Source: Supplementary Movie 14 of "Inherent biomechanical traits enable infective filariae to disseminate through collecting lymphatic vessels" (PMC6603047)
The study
The authors label live nematodes with fluorescent dye, inject them into mouse skin and film them. They work with infective larvae of the parasitic filaria Litomosoides sigmodontis and, for comparison, with nematodes isolated from soil (bacterivores and plant parasites), which are not parasites of vertebrates.

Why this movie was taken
It belongs to the soil nematode comparison. About 30-50 nematodes stained red with TRITC were injected into the dorsal skin at the tip of the ear of an anaesthetised mouse (BALB/c females were used for intravital imaging) while the needle was withdrawn. The ear was filmed with a fluorescence stereomicroscope through intact skin, without surgical exposure or antibody staining. The nematodes vary in size and type of movement. The paper does not say what the green signal or the dark branching lines are in this movie. Single panel; the printed clock runs from 0 to about 16 min 53 s over 66 frames, about 16 s apart on average. Scale bar 500 µm.

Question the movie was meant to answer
How do soil-derived nematodes behave in and around the injection site after being placed in the ear skin?

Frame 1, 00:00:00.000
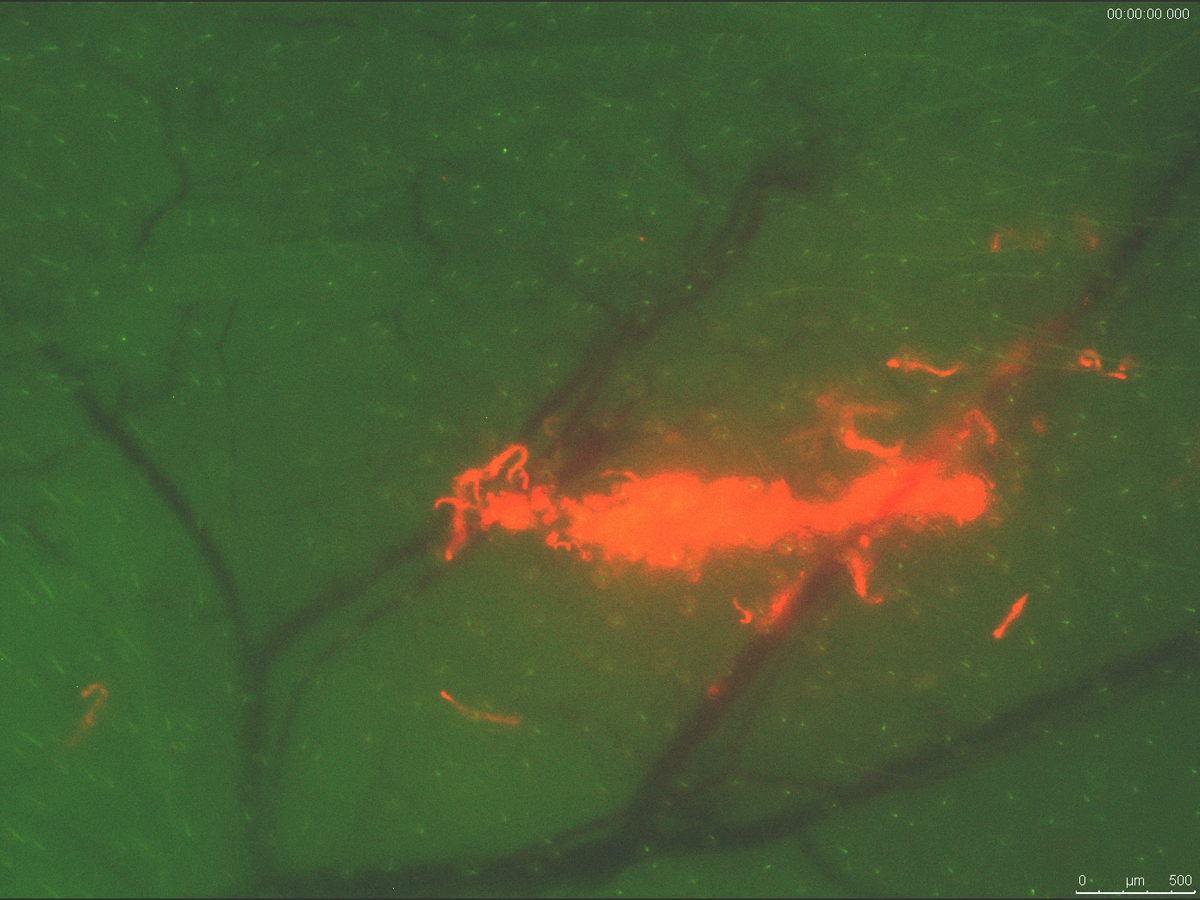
This is the skin of a living mouse ear: thin, collagen-rich dermis under epidermis, fed by branching vessels. The vessels are probably the dark branching lines, since haemoglobin absorbs light; the diffuse background and short bright flecks are probably skin and hair autofluorescence. Into this tissue come TRITC-stained soil nematodes. A nematode has only longitudinal body-wall muscle working against a pressurised body and stiff cuticle, so it moves by bending and needs something to push against. Soil pores offer that; dermis is a dense, warm fibre mesh. The experiment asks whether motility alone lets non-parasites leave the needle track and spread, as a comparison for filarial larvae.

At the start, most of the stain sits in one elongated deposit over 2 mm long, probably packed worms plus free dye filling the pocket left by the withdrawn needle. Curved and hooked bodies project from its edges, especially at one end. A vessel crosses the deposit as a darker band, suggesting that part of the deposit lies beneath it, and stain extends diffusely along that vessel. Several worms, some roughly 300–400 µm long, already lie apart, one over 1 mm away. Whether they crawled, were carried by injected fluid or lie on the surface cannot be told from one frame.

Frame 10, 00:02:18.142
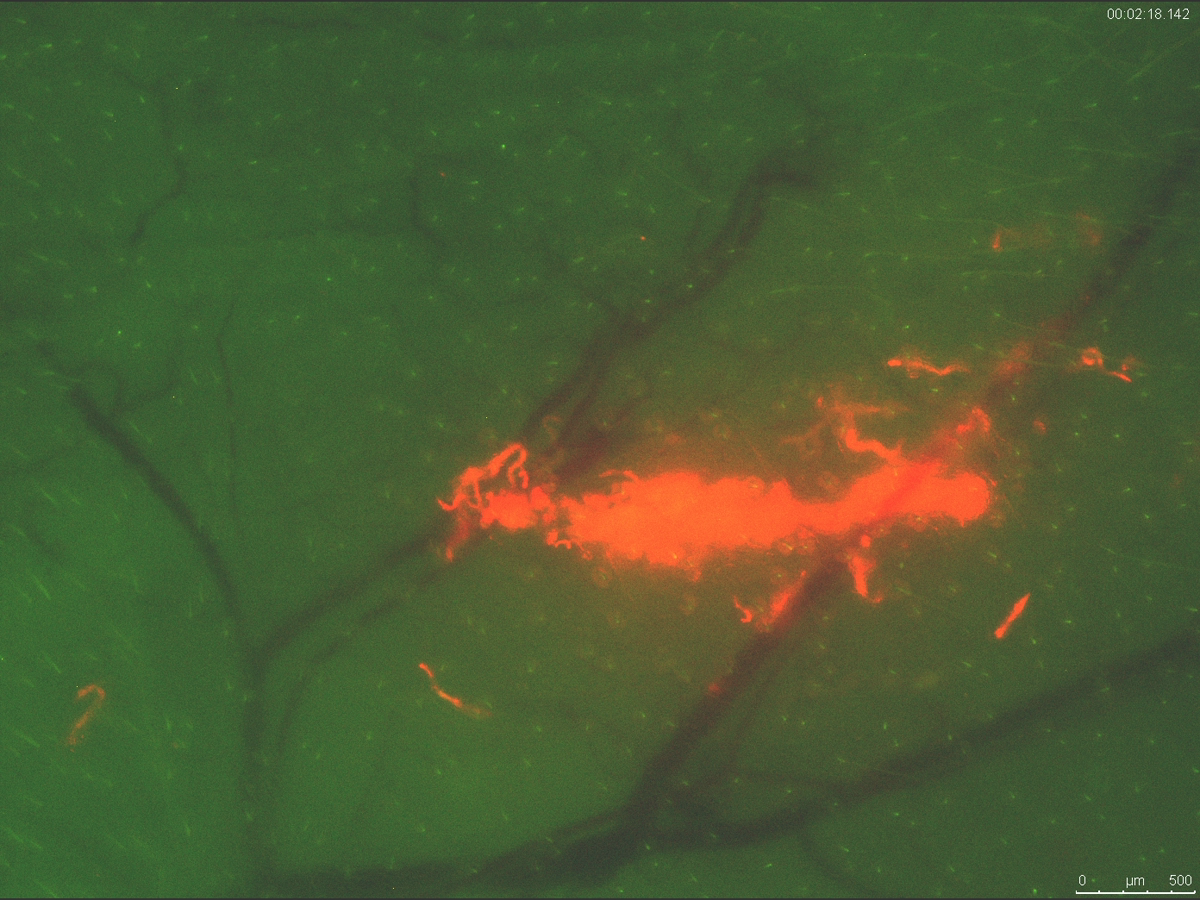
At least one soil nematode is crawling through or over the skin. The isolated worm nearest the deposit, about 400 µm long, advances one end by roughly 150 µm in the first minute, about 2.5 µm/s, then almost stops. The leading end first swings sideways, then turns to a new heading; about 30 s in, a hump appears in the rear of the trunk, and the rear end is drawn roughly 110 µm along. The body now passes through where the tip began. This suggests active bending, with the trunk following a path opened by the front; drifting fluid would not produce it. The fainter trailing end may lie deeper.

Other worms move without leaving. Bodies at both ends of the deposit shift their bends, and a loop near the crossing vessel tightens, so muscles are working but gaining little ground, perhaps because neighbours or fibres block them. A straight, rod-like worm stays still and may be inactive or dead. The deposit keeps its outline, so there is no mass exit yet.

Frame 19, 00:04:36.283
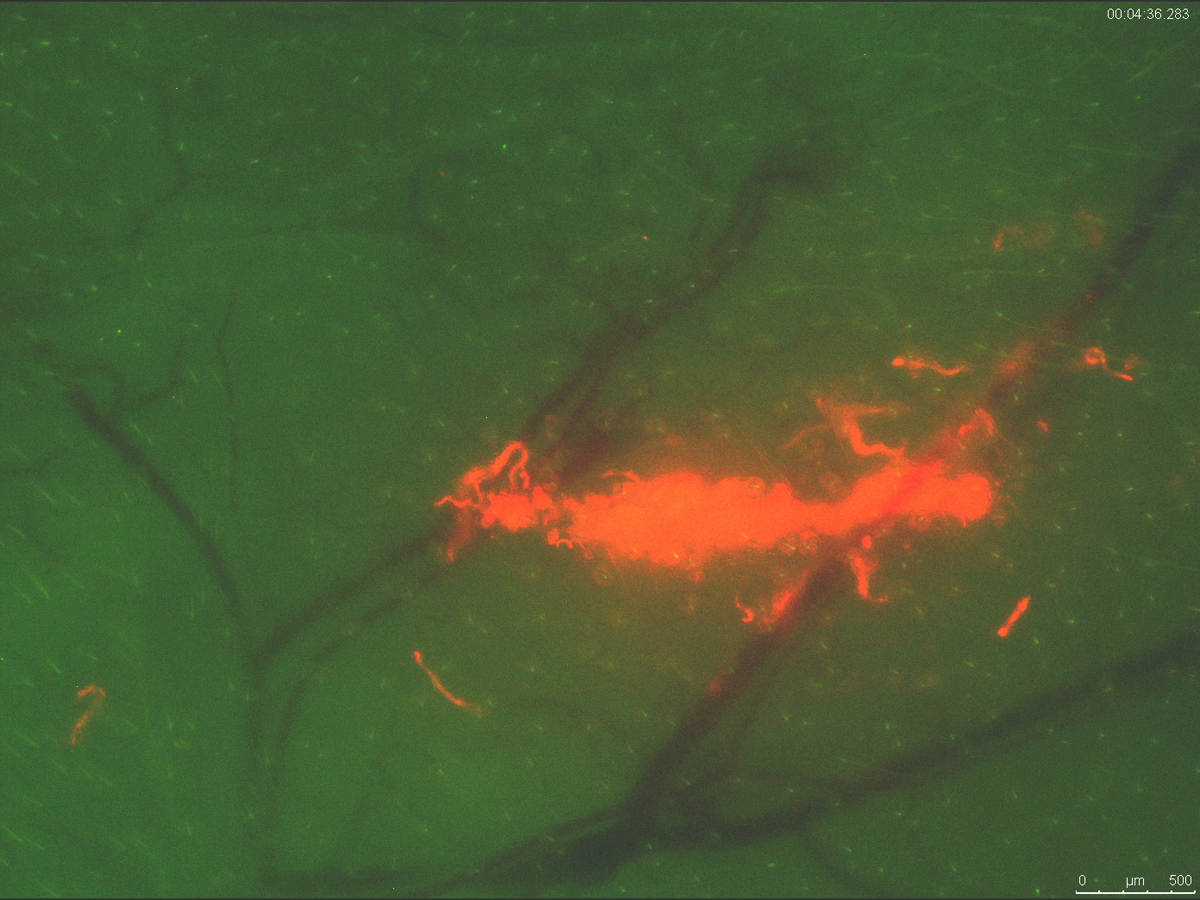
The soil nematodes keep bending, but they gain almost no ground. The isolated worm that had been crawling advances its leading end only about 55 µm in more than two minutes, roughly 0.4 µm/s against about 2.5 µm/s earlier, and the tip hooks from side to side on the way. Its faint tail follows by less, about 20–40 µm, and its kinked trunk relaxes into a smooth arc. That fits a slow forward slide with muscle tension easing. The worm may be pausing, tiring in warm tissue or meeting denser fibres; the frames cannot separate these.

Elsewhere, activity is local. The rod-like worm is alive after all: its thin end curls into a small hook at about 2:50–3:05, straightens, then draws in so that the body looks about 20 µm shorter near 4:20. A free worm near the deposit rounds one tip only briefly, and the small worm beyond the crossing vessel hardly moves its ring. The thin worm at the deposit's end flexes in place. The deposit keeps its outline, so muscle activity alone is still producing little dispersal.

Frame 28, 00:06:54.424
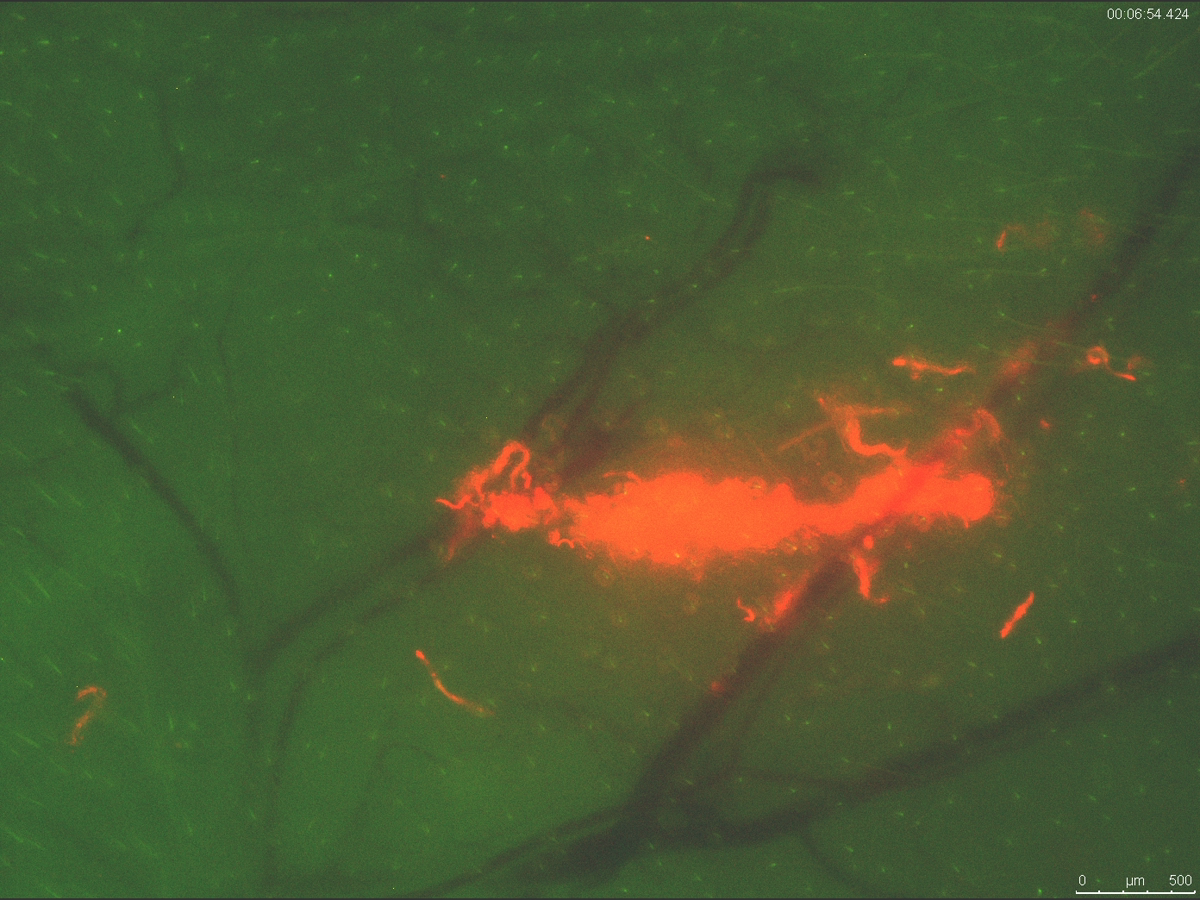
The soil nematodes are still alive and flexing, but they are not dispersing. The isolated worm makes its first clear withdraw-and-retry: it extends its leading tip a little further and holds it, then at about 6:24 pulls it back roughly 85 µm within one 15 s interval, and in the next half minute pushes it out again to almost where it stood at 4:36. The faint tail slips back by only about 20 µm. Worms in other substrates back up after meeting an obstacle, but a spontaneous reversal would look the same.

Beside the deposit, a faint, probably deeper worm gradually unbends from a loose curve into a straight rod about 250 µm long, and the hooked body at the crossing vessel opens slightly and dims, as if changing depth. The small worm past that vessel keeps its coil. The rod-like worm shortens and lengthens by about 20 µm several times and ends with its thin end hooked, so its muscle also works.

The deposit's outline persists. Bending without sustained displacement suggests that these worms are not converting muscle work into thrust in this tissue, though why is not shown.

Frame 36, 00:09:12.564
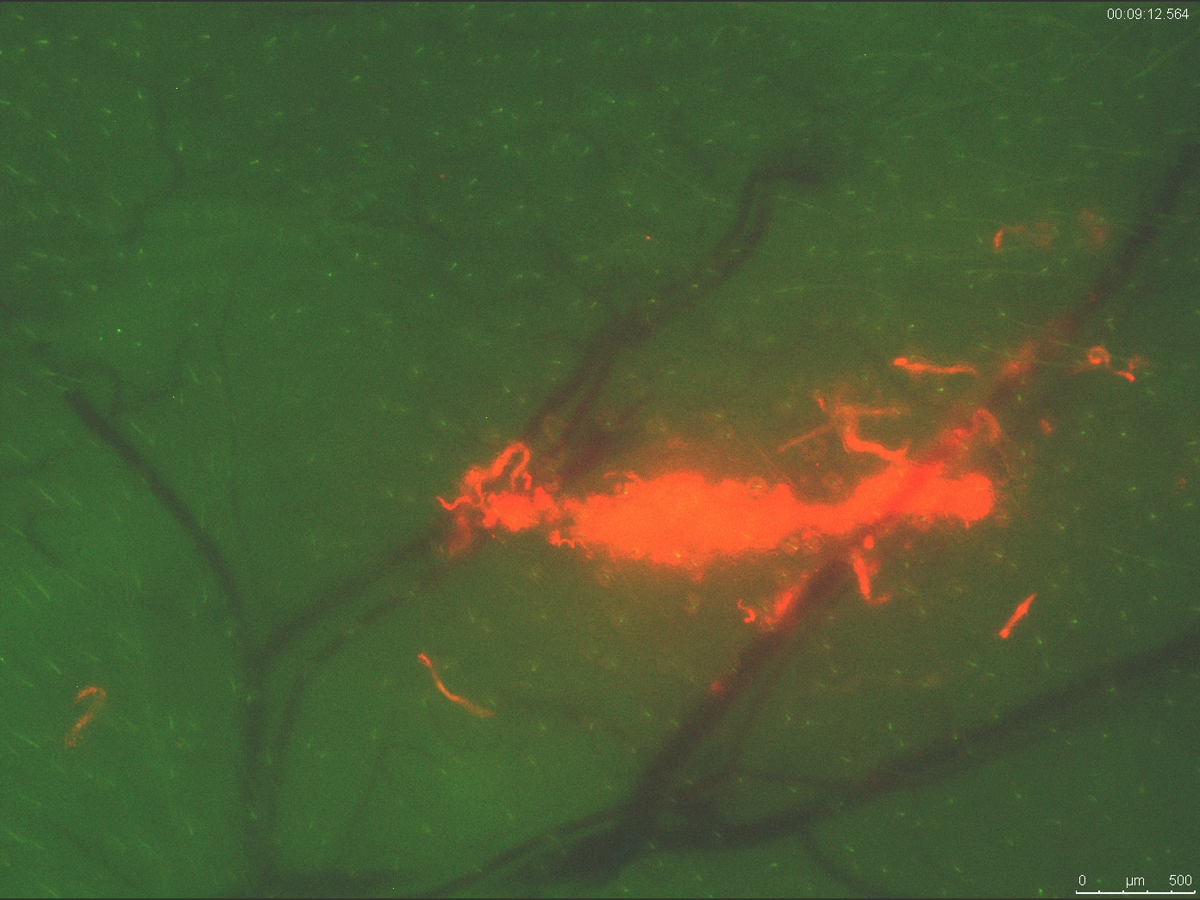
The soil nematodes remain active, but their movements are now mostly probing and re-bending on the spot. The isolated worm twice swings its bright leading tip sideways into a small hook and straightens it again, finishing a little behind its farthest reach, while the rest of its body barely moves. Movement restricted to the front resembles the head-searching nematodes make when sampling a substrate; here it may mean the tip finds no path it can push into, though spontaneous twitching would look similar.

At the same end of the deposit, the pointed projection of a faint, probably deeper worm beside the vessel blunts and sharpens by turns, more likely a change of depth or tilt than a lasting retraction. A worm near the deposit's far end flattens its waves and extends slightly, but stays in place. The rod-like worm draws its thin end in by about 20 µm and lets it out again. The small worm past the crossing vessel keeps its ring while its free end bends. The deposit's outline is unchanged. Continued bending argues against general paralysis by the tissue so far, and points instead to poor traction or failure to sustain a coordinated wave.

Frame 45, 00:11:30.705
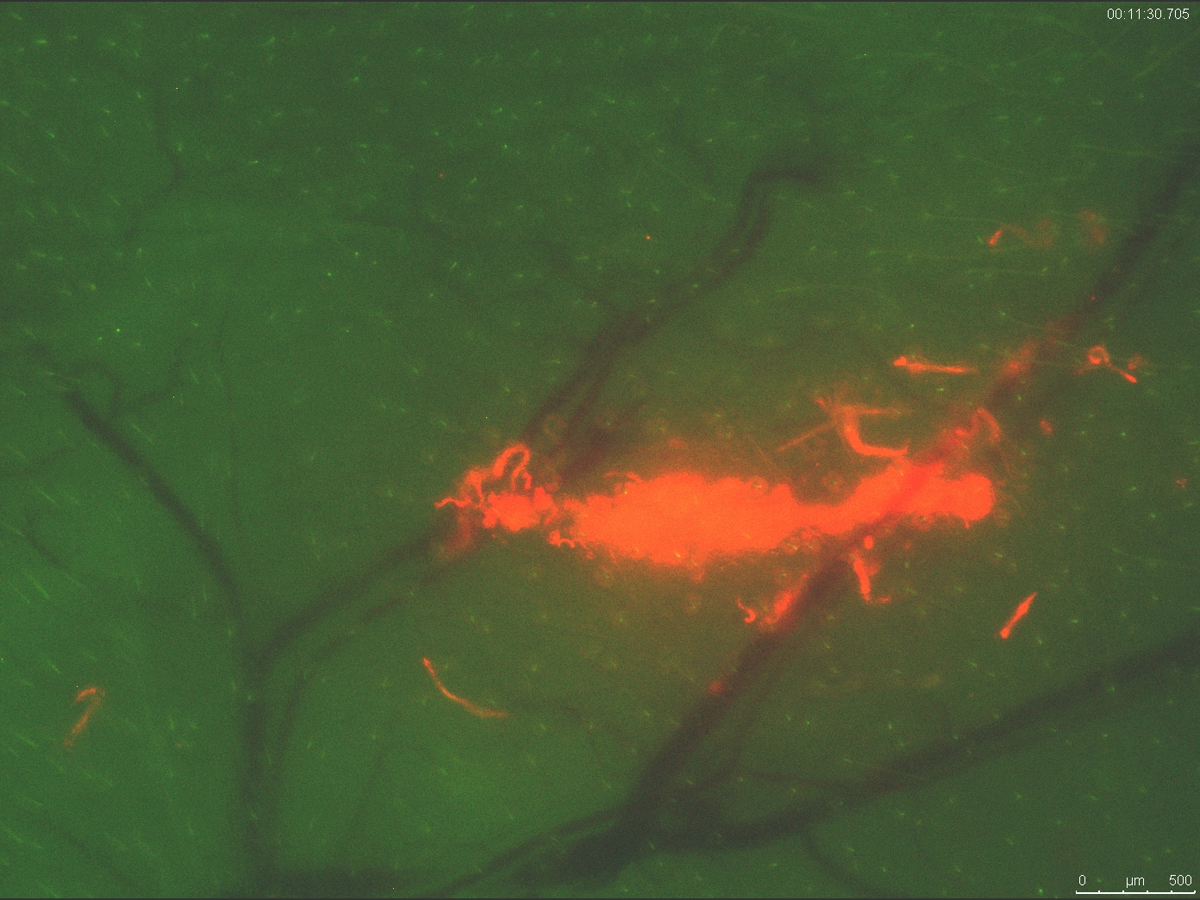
The isolated soil nematode reverses and then pushes forward again, so it still coordinates its whole body but ends with little net travel. After half a minute of stillness its leading tip pulls back roughly 80–90 µm within one 15 s interval and becomes blunt and rounded, and the trunk throws itself into several small bends. Over the next half minute the rear end is carried about 55 µm farther back. The tip then creeps forward to within about 30 µm of where it started. This is its second withdrawal, after the one near 6:24, and the first in which the whole body visibly backs up. Nematodes on other substrates often back up and retry when the head meets an obstacle; that is a plausible reading here, but a spontaneous reversal, or parts of the body changing depth and visibility, could contribute.

Other worms re-bend in place. A thick worm rooted at the deposit smooths its angular kinks into one broad curve, the free worm near the crossing vessel throws one large wave at about 10:14–10:30 and then straightens, and the wavy worm farthest along that vessel unhooks its bright tip. The deposit's outline holds. Failure to disperse therefore does not mean the muscles have failed: pushes are made, then largely cancelled.

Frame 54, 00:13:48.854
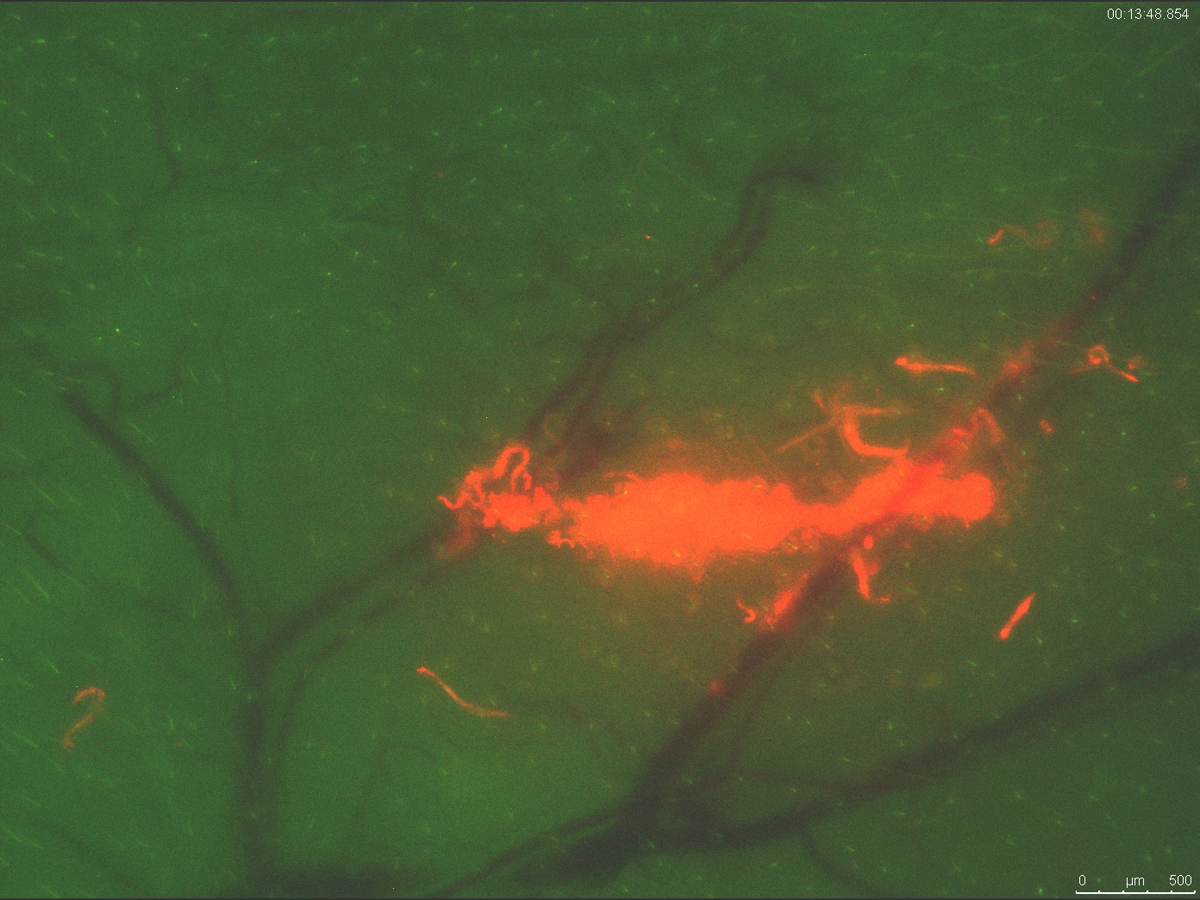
The isolated soil nematode re-aims its front end and so changes heading without leaving its place. Its leading tip, unchanged for the first 45 s or so, pulls in by roughly 70 µm and rounds into a small knob while several short bends form along the trunk; the tip hooks to one side, then to the other, and extends again along a path turned away from the old one. The tail stays almost fixed, and the trunk changes from a single arc to a shallow S, so opposing muscle bands are now contracting at different points along the body. This is the third withdraw-and-retry cycle, which strengthens the idea of repeated probing, but the tip ends only about 60 µm from where it began. Heated C. elegans also pause, reverse, turn and set off on a new heading (PMC3520762), so warm skin is another possible trigger, as is an internally driven reversal.

The farthest worm, well away from the deposit, tightens its hooked end slightly while its opposite end bends and becomes clearer, probably by changing depth. The rod-like worm curls its thin end into a hook at about 13:00–13:20 and straightens it; the small coiled worm barely changes. The deposit holds its outline, so nearly 14 minutes of intermittent bending have still produced no visible exodus.

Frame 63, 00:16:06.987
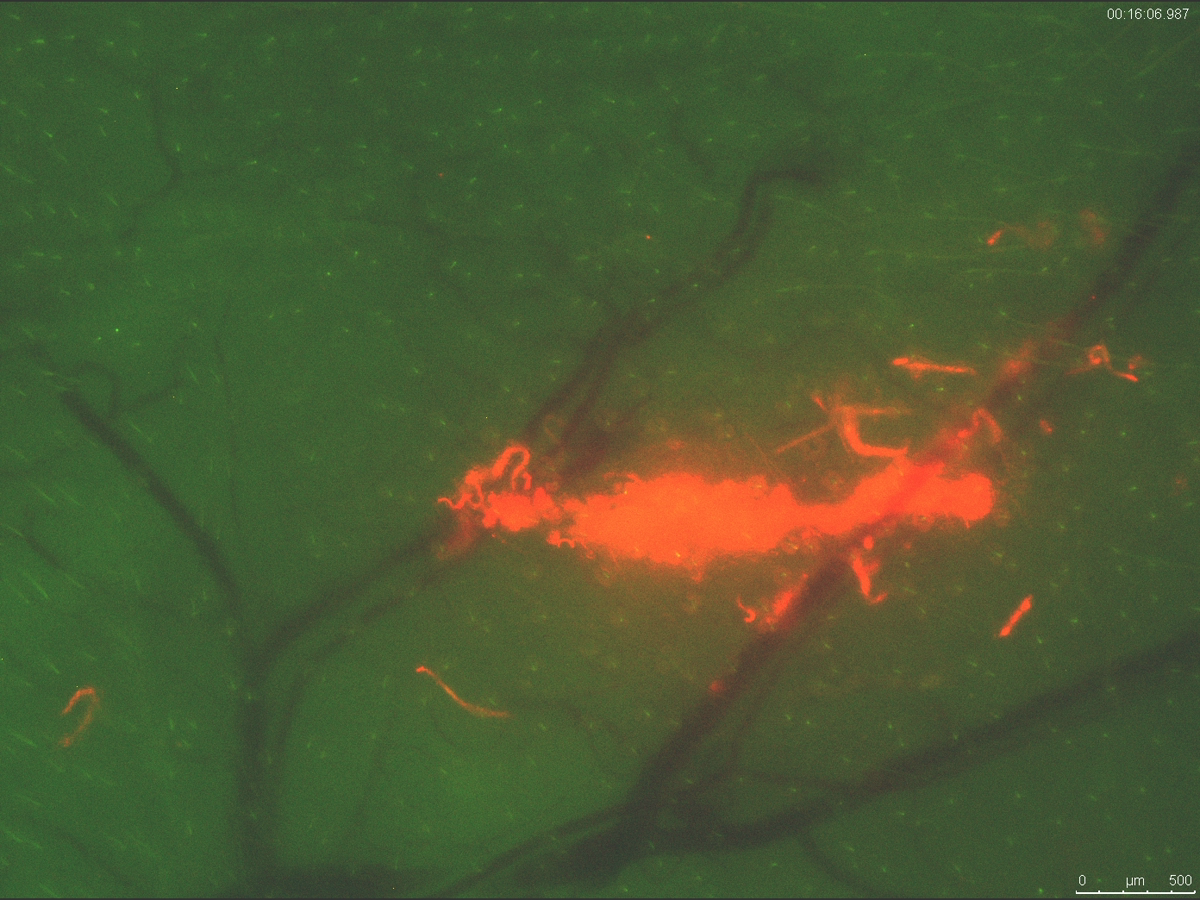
The soil nematodes move in separate bouts: the isolated worm has gone quiet while the farthest worm makes its largest movement so far. The isolated worm, which three times withdrew and retried, holds its new heading for more than two minutes with both ends almost fixed. This is a pause after its last push, and 16 minutes cannot separate resting from fatigue, heat stress or jamming in fibres.

The farthest worm re-bends along its whole visible length between about 14:05 and 15:35. Its hooked end straightens, swings and opens into a broad arch, the tip ending roughly 60 µm away; then the rear half, which was kinked one way, bows the other way while its tip stays near its old place. Front first and rear after suggests a bend passing along the body, yet the worm does not travel, so a wave alone is not enough to give thrust here.

The wavy worm along the vessel swings its bright tip at about 14:20–14:50 and returns it. The rod-like worm again draws in its thin end, the thick worm at the deposit re-bends only slightly, and the small coiled worm keeps its ring. The deposit's outline persists, so these visible worms remain active without spreading; worms packed inside it cannot be judged.

